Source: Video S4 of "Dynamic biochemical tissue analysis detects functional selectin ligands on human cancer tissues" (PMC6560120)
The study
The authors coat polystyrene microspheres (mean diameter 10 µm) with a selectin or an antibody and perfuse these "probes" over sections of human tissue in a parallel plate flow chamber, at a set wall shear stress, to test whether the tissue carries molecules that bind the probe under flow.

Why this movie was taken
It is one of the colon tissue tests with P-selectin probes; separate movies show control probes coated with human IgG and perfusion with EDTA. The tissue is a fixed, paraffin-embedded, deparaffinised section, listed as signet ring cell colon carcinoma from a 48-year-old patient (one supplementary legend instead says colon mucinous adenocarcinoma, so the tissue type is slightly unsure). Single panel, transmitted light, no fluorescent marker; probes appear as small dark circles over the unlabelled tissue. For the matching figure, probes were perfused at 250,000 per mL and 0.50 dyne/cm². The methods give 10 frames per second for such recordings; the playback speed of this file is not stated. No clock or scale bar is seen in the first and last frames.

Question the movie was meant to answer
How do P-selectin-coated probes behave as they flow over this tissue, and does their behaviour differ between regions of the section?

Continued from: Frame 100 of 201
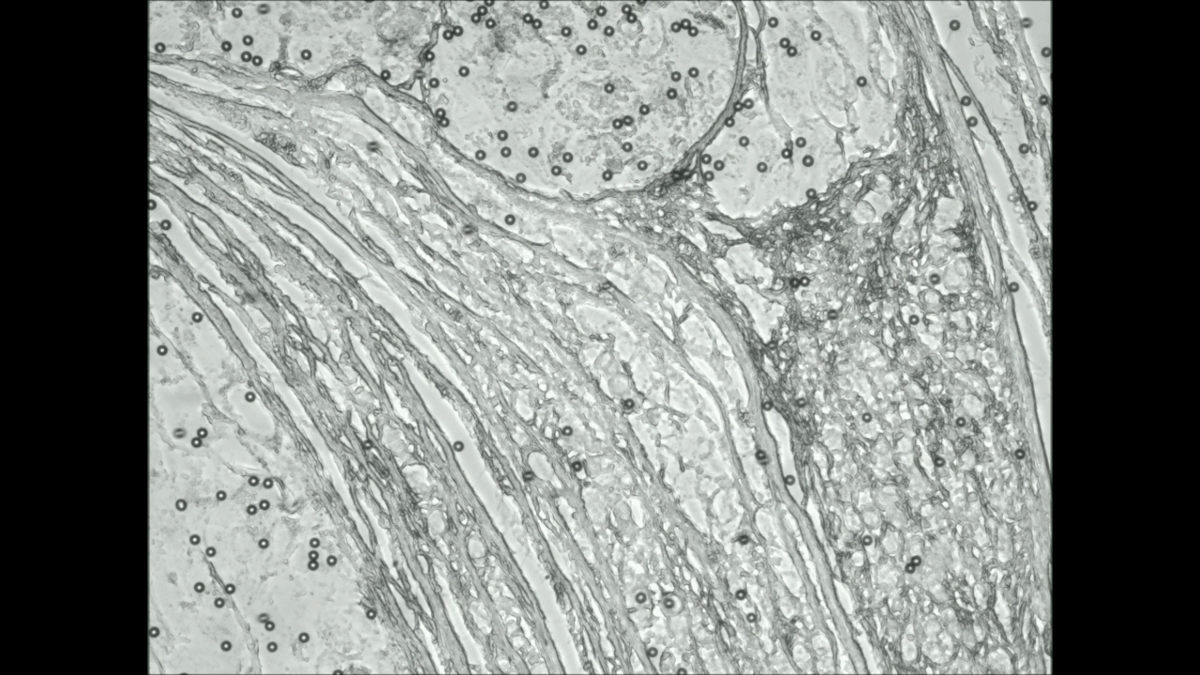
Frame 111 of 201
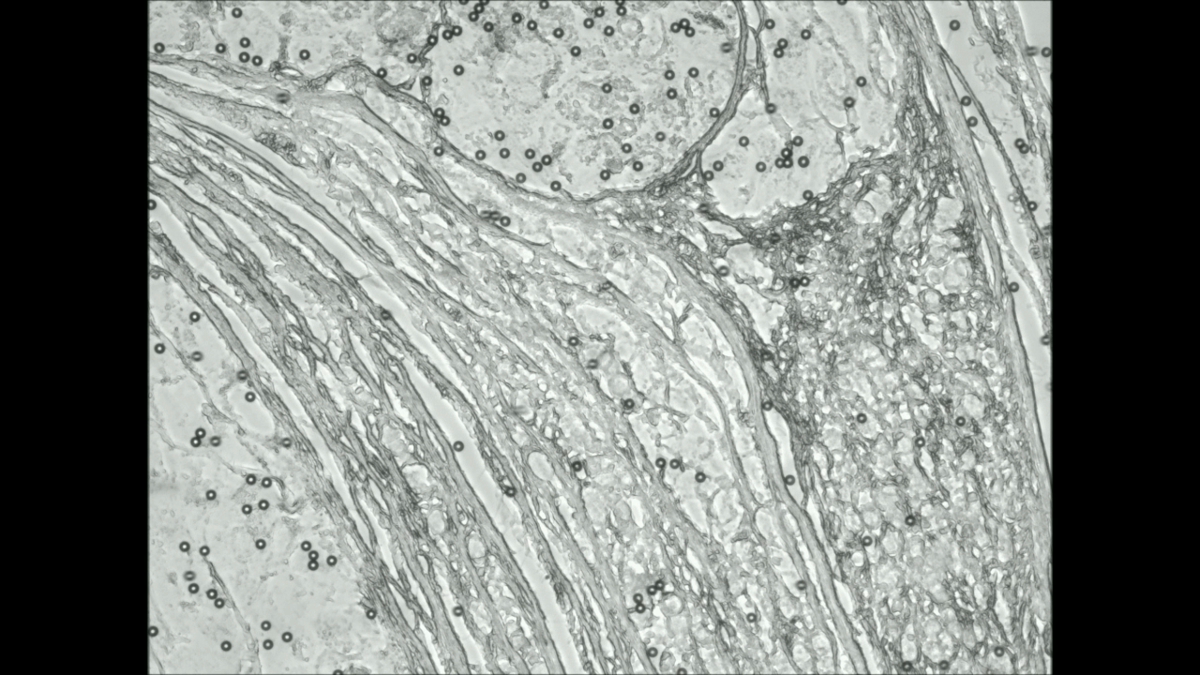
The smaller mucin-like pool gains P-selectin probes again, though here earlier captives may help to catch them. Two newcomers, smeared on arrival, stop beside a slow resident and all three stay together to the end. Ligand could hold them, but contact or slowed flow behind the resident would also explain the stop. A cleaner capture occurs near the lower margin of the large pool, where a lone probe loses its smear, halts within about two frames and then barely moves, as several bonds forming quickly would allow.

Hold strength still varies locally. Beside the bands, one probe advances about two diameters past a fixed neighbour, and one member of a tight group creeps while the others stay put.

On the meshwork, the slow pair continues at roughly half a diameter per frame, then disappears; a smeared pair downstream is probably the same one, released. Its contacts were therefore probably weak, whether specific or not. Most other probes there are swept on, and the few held ones stay.

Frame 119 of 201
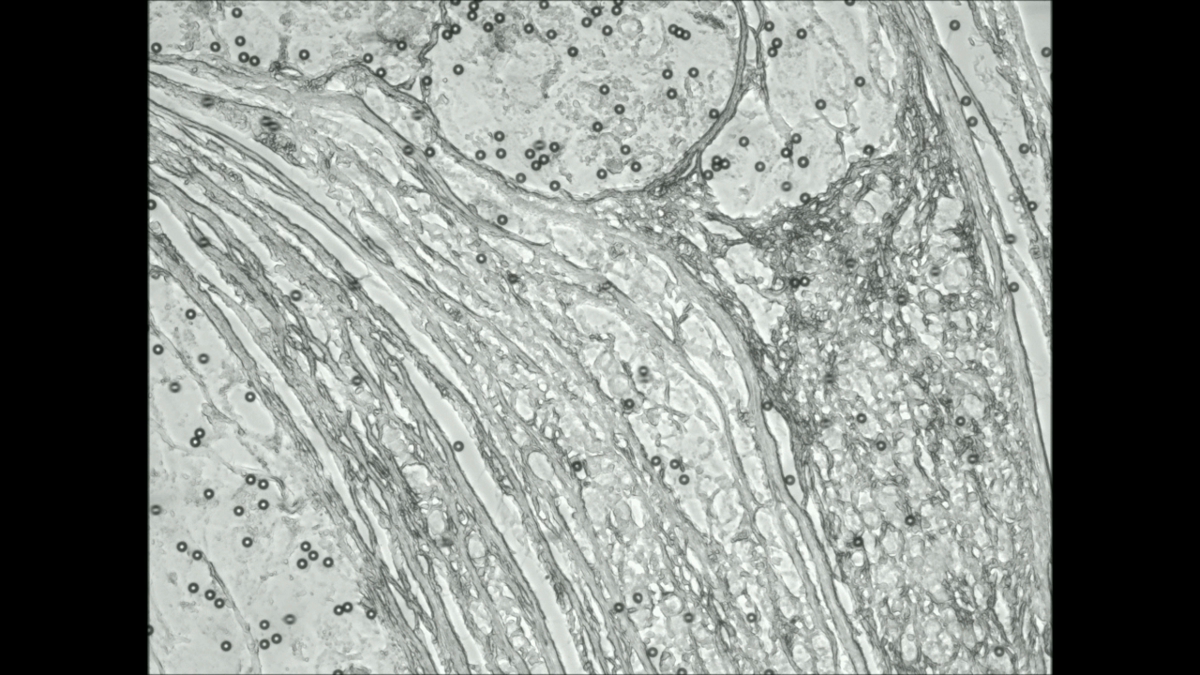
The large mucin-like pool now releases two P-selectin probes almost together. The pair holds at its downstream septum for about half the interval, shifts slightly, then crosses fibrous tissue at four to five diameters per frame. A shared disturbance, or one probe dragging the other, could explain the joint loss, while a third probe beside them only creeps about one diameter.

In the smaller pool the tight group breaks up, and a trio, probably from it, ends beside the downstream septum. The hold I described there was therefore weak and temporary.

New captures balance these losses. A pair sweeps across the bands and slows just inside the neighbouring pool's upstream margin, next to a resident. Over fibrous tissue, one probe drops from four or five diameters per frame to about one in the final step, while another nearby continues at almost four. A local tether fits, but so does brief contact with a ridge. Most probes held on the meshwork stay put.

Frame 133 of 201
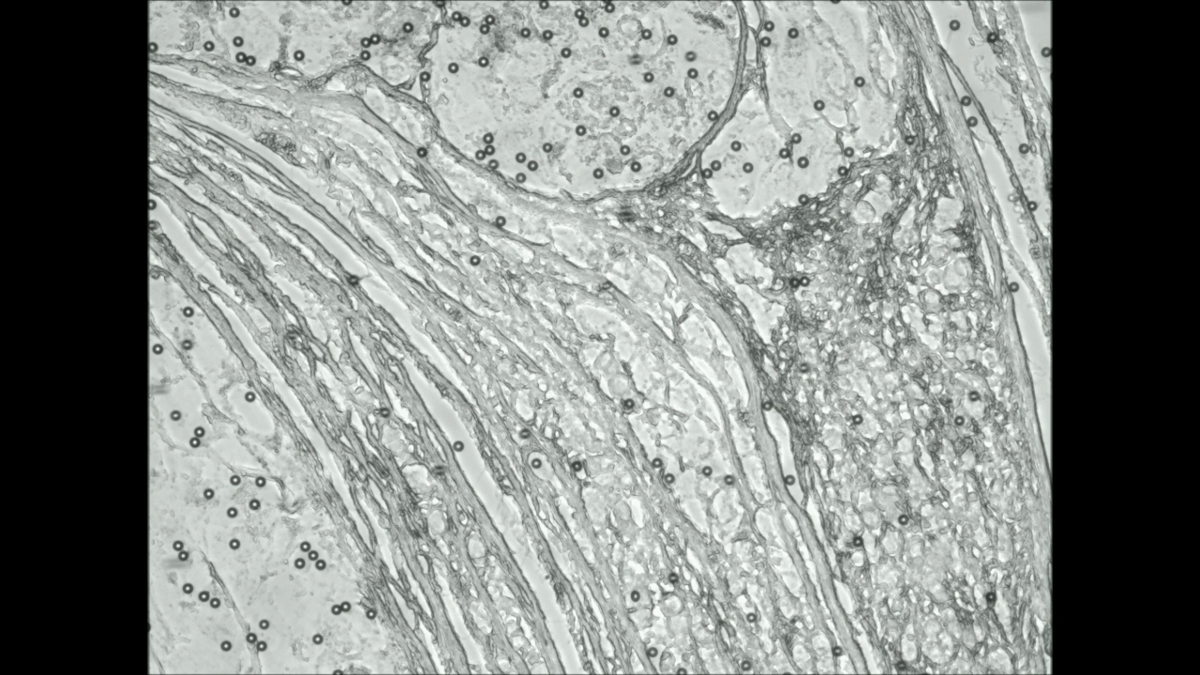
Paler tissue between the fibrous bands now slows several P-selectin probes at once, so the slow population outside the pools is more than an occasional stray. Three neighbours there creep by about a diameter or less at first. The leading probe seems to break away soon after another arrives against it, while the other two creep on to about one and a half diameters in all. Behind them a newcomer moves at no more than about one diameter per frame, where passing probes cover four or five. Scattered ligand or displaced mucin could supply such tethers, though uneven tissue may also brake them.

The pool beside the bands keeps nearly all its residents. Some creep about one diameter while immediate neighbours hold, so loss there is slow relative to the traffic over the bands.

The smaller pool loses part of the trio at its downstream septum within two frames, another short-lived hold. On the meshwork, a passing probe comes up against a fixed pair and leaves it in place, consistent with firm, possibly nonspecific, attachment.

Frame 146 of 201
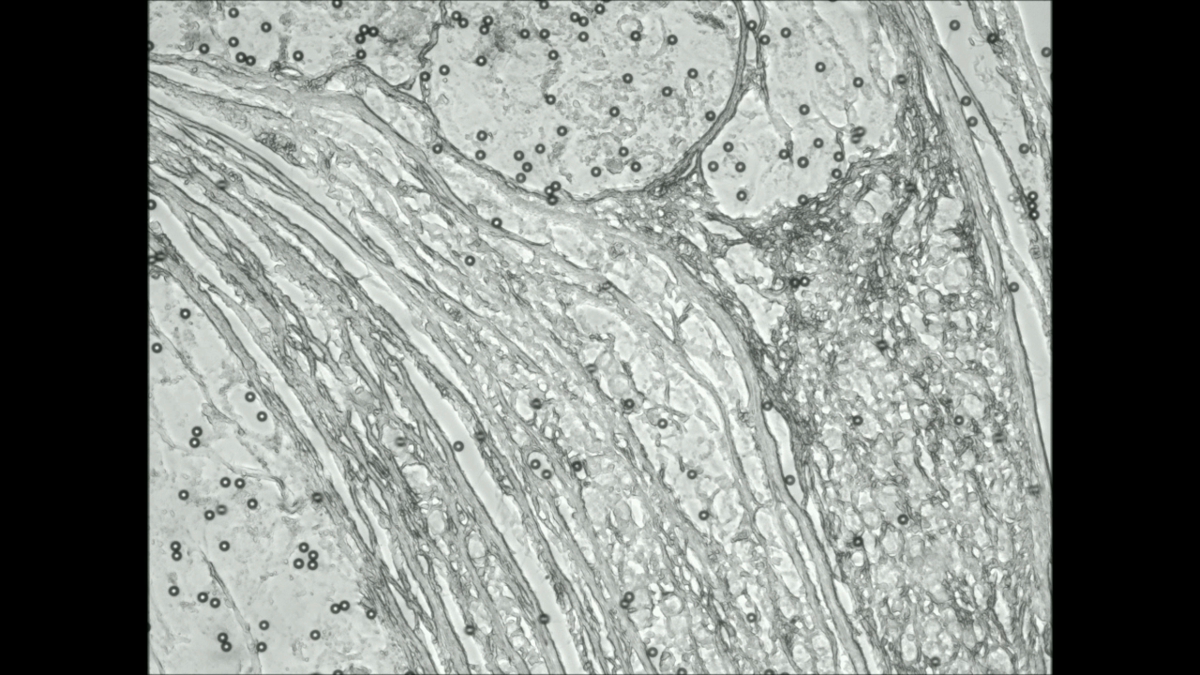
The septum bordering the large mucin-like pool now looks like a place where P-selectin probes collect, possibly because a raised edge adds to ligand binding. A probe long held in the smaller pool breaks away, crosses into the large pool at about four diameters per frame, then drops below one within two frames and settles against the far septum. The same probe has thus been freed and stopped again, as reversible contacts would allow. A smeared pair arrives behind it and ends pressed against it, too recently to call captured. Likewise, two newcomers join a long-held probe upstream of the meshwork. Such pile-ups may reflect obstruction more than new ligand.

Farther downstream in the large pool, a tight group loses members; one, probably released from it, stops again at the septum. Other residents creep up to about three diameters while neighbours hold.

In paler tissue between the bands, a newcomer slows sharply without a neighbour to block it and creeps at about a tenth of a diameter per frame, which better supports a local tether. Two earlier slow probes have left there.

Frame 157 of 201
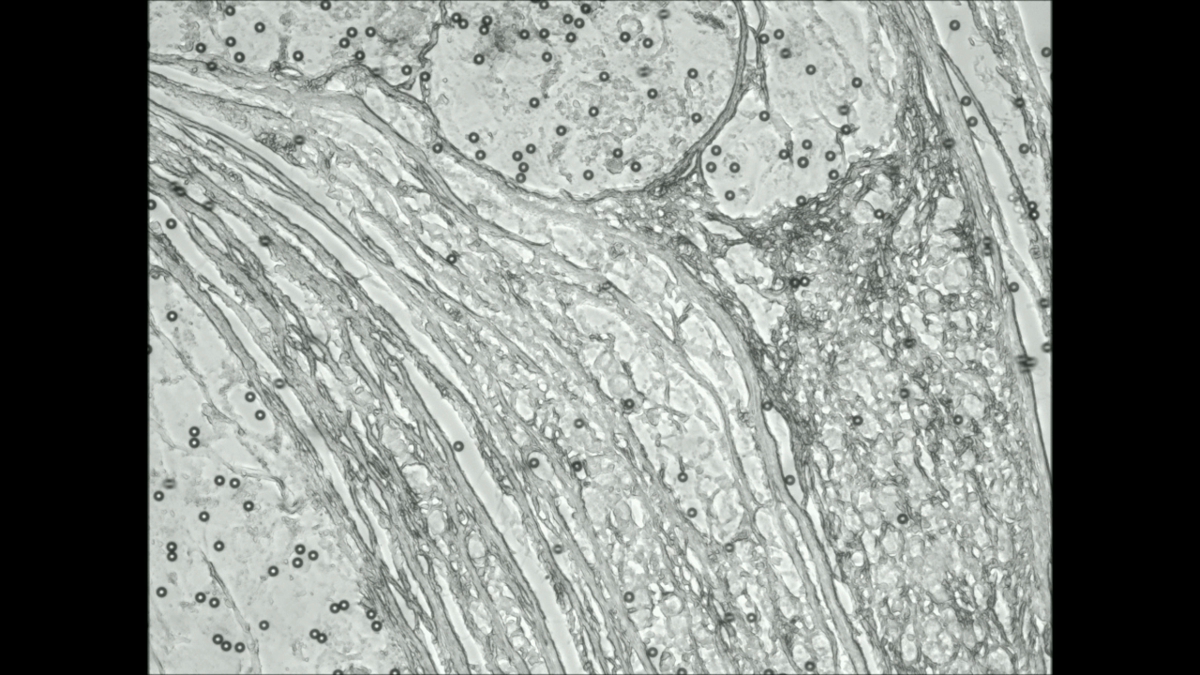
The septum of the large mucin-like pool keeps its held P-selectin probe only a little longer than the pair that had just run into it. The pair leaves in the very next frame and crosses the fibrous bands at four to five diameters per frame, so its stop was a collision rather than capture. The earlier arrival stays until about frame 150, then leaves as another fast pair passes close by; a nudge or spontaneous bond failure could have freed it.

Fibrous tissue beside the large pool also releases a long-held probe. It crosses the bands at about four diameters per frame, then drops below one near another held probe and creeps on. Bonds re-forming under it could do this, though uneven tissue could too. In the paler tissue, the recent newcomer creeps, steps forward about two diameters, then accelerates over several frames to nearly four diameters per frame and escapes, as expected when its few bonds fail one after another.

The pools keep most residents. In the large one, several creep about two diameters while others hold; beside the bands, one leaves its tight group, advancing about four diameters while its neighbours stay. Most probes held on the meshwork remain fixed.

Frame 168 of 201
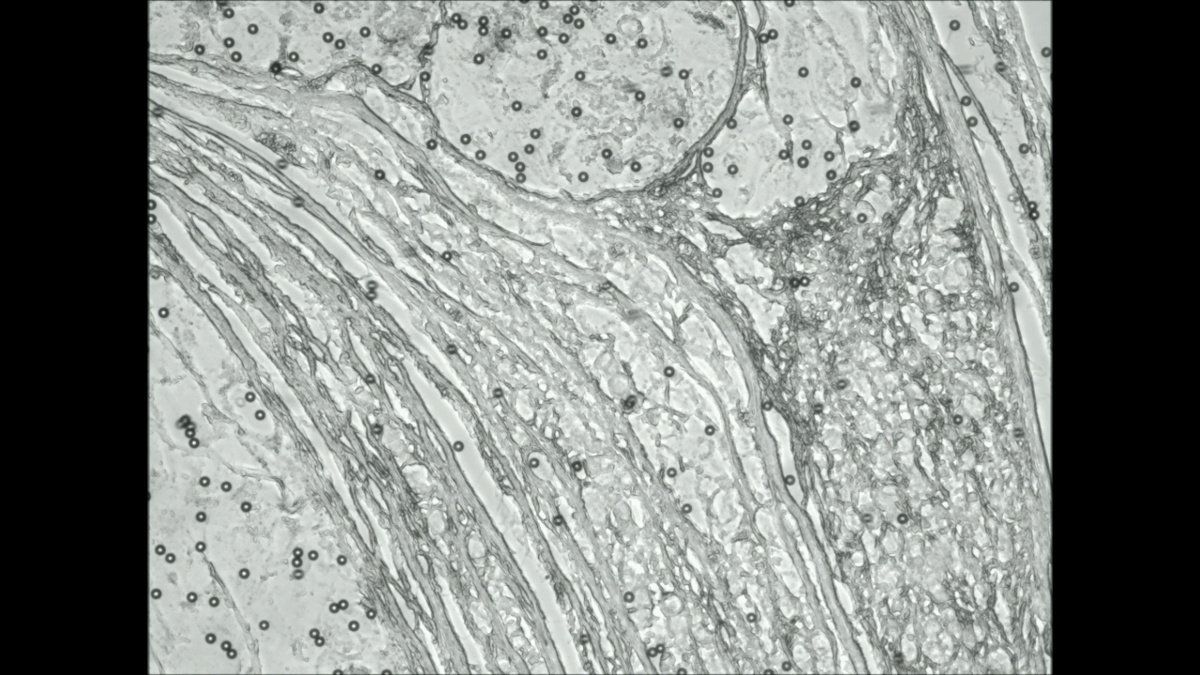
Tissue among the fibrous bands selectively brakes one of two P-selectin probes that arrive almost side by side. One drops from about four diameters per frame to below one within five frames, with no neighbour blocking it, while its companion continues at about five. Shared flow cannot explain that difference. Bonds forming under one probe could, as could slightly different heights or a local ridge. Another pair crosses the bands steadily without slowing.

A smeared cluster travels at seven to eight diameters per frame over meshwork and bands, then ends as crisp, separate rings against two residents of the neighbouring mucin-like pool. Its stop is abrupt, but whether ligand or the residents arrested it is unclear, and one frame cannot show whether it will hold.

Residents of the large pool creep up to about two and a half diameters while some hold. Several fast probes cross among them without stopping, so capture remains selective even there. Most probes held on the meshwork stay fixed.

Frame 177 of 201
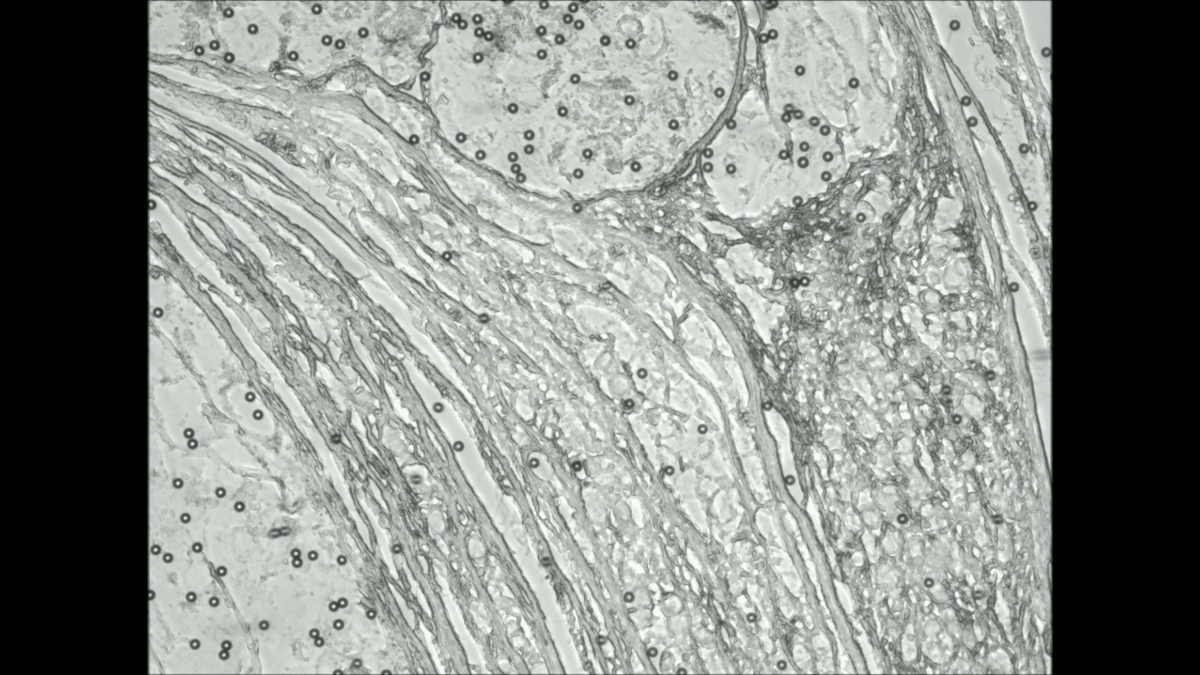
Arrest on contact proves brief again in the mucin-like pool beside the bands: the P-selectin cluster that had just stopped against two residents is gone by the next frame, while both residents stay. Its stop was a collision or momentary contact, not capture. Later probes pass close to the same residents and move on, leaving them in place, so these residents' bonds outlast such encounters. Nearby, one resident creeps about two and a half diameters as most neighbours move much less.

The smaller pool holds its older residents while a loose group of three passes among them at about four diameters per frame without slowing. Crisp outlines alone therefore do not mean capture, and contact is needed as well as ligand. Downstream of the large pool, a dark clump held at the septum for several frames leaves abruptly, as expected when its last weak contacts fail.

Among the fibrous bands, a probe keeps creeping, nearly three diameters in all with nothing blocking it. Sustained slow motion favours repeated tethering there, though drag on uneven tissue remains possible. On the meshwork one newcomer brakes to a stop, and most probes already held do not move.

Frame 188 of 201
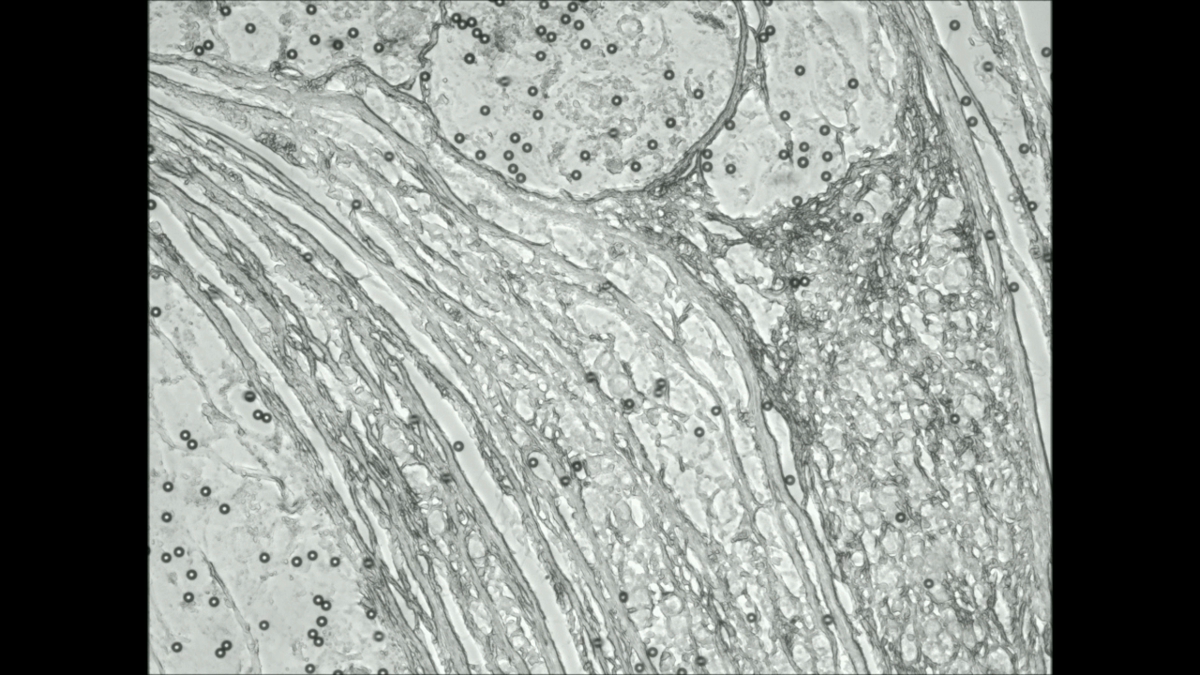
The septum between the pools separates probes that arrived together. Of the group of three crossing the smaller mucin-like pool at about four diameters per frame, two run on through the large pool, whereas the third slows within two frames just past the septum and then creeps a little over two diameters. A tether formed under one probe would explain the difference, though a lower path bringing it into contact may have come first. Older residents of the smaller pool hold throughout. Beside the large pool's upstream margin, another slow probe advances about two diameters and nearly stops.

Deeper in the large pool, one resident creeps steadily at about a quarter diameter per frame, a second slows from over half a diameter per frame to a near stop, and others hold. Steady turnover of bonds and local gains in bond number could explain these differences.

Among the fibrous bands, a held probe releases gradually, shifting about one diameter before reaching nearly three per frame, and a creeping one breaks free at nearly four. Stepwise bond loss fits, as does rolling off a ridge. A passing probe stalls nearby for two or three frames, then leaves, so contact there remains weak. Most probes held on the meshwork stay fixed.

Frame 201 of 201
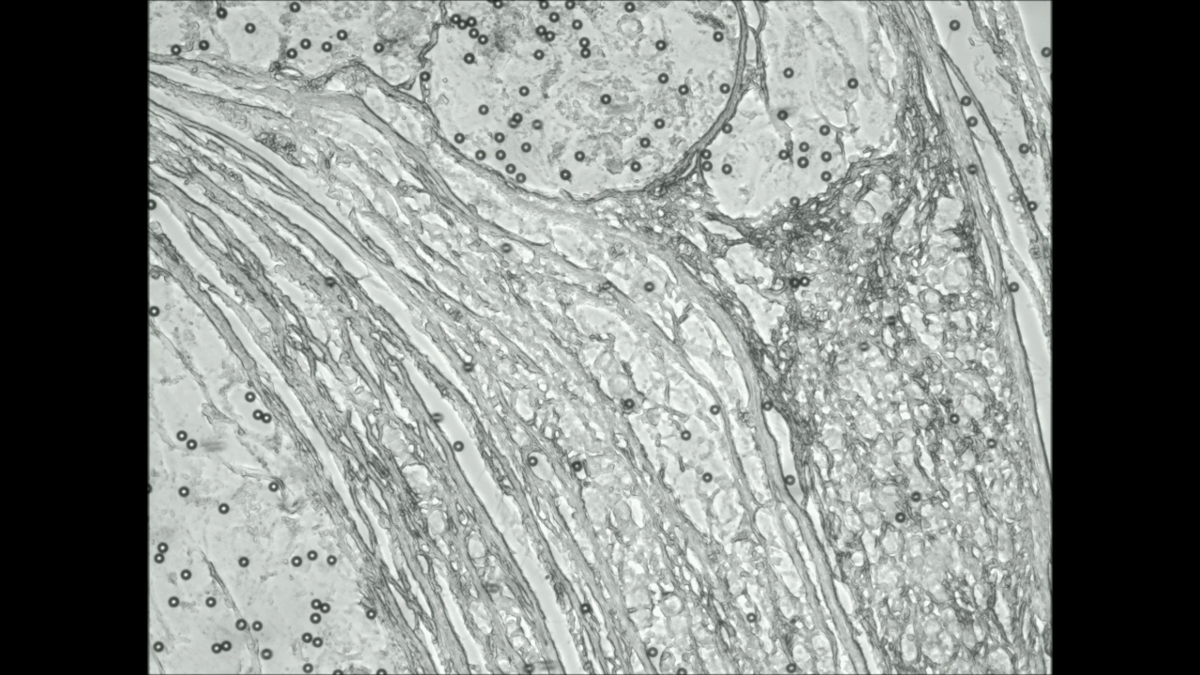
Free P-selectin probes travel equally fast over pool and stroma, so slower flow over the pools cannot easily explain the creeping residents there. A pair crosses the smaller mucin-like pool, the septum and much of the large pool at about five diameters per frame, the pace of most probes over the fibrous bands. Meanwhile, residents of the large pool creep about one or two diameters in the whole interval and others hold, as selectin tethers forming and breaking would allow. The pair has just reached a resident, and its hold is untested.

A probe entering from the meshwork runs into a fixed pair there without moving it, continues at one to two and a half diameters per frame, pauses for about two frames on a small tissue spur, then moves on. Obstruction and surface drag explain this stop-and-go course as well as brief tethers do. On the meshwork, a held probe lets go and reaches more than three diameters per frame within four frames, while the few others stay fixed.

Slow movement is thus commonest in the pools, but not exclusive to them. P-selectin ligand is the likely cause, though specificity rests on the IgG and EDTA controls.

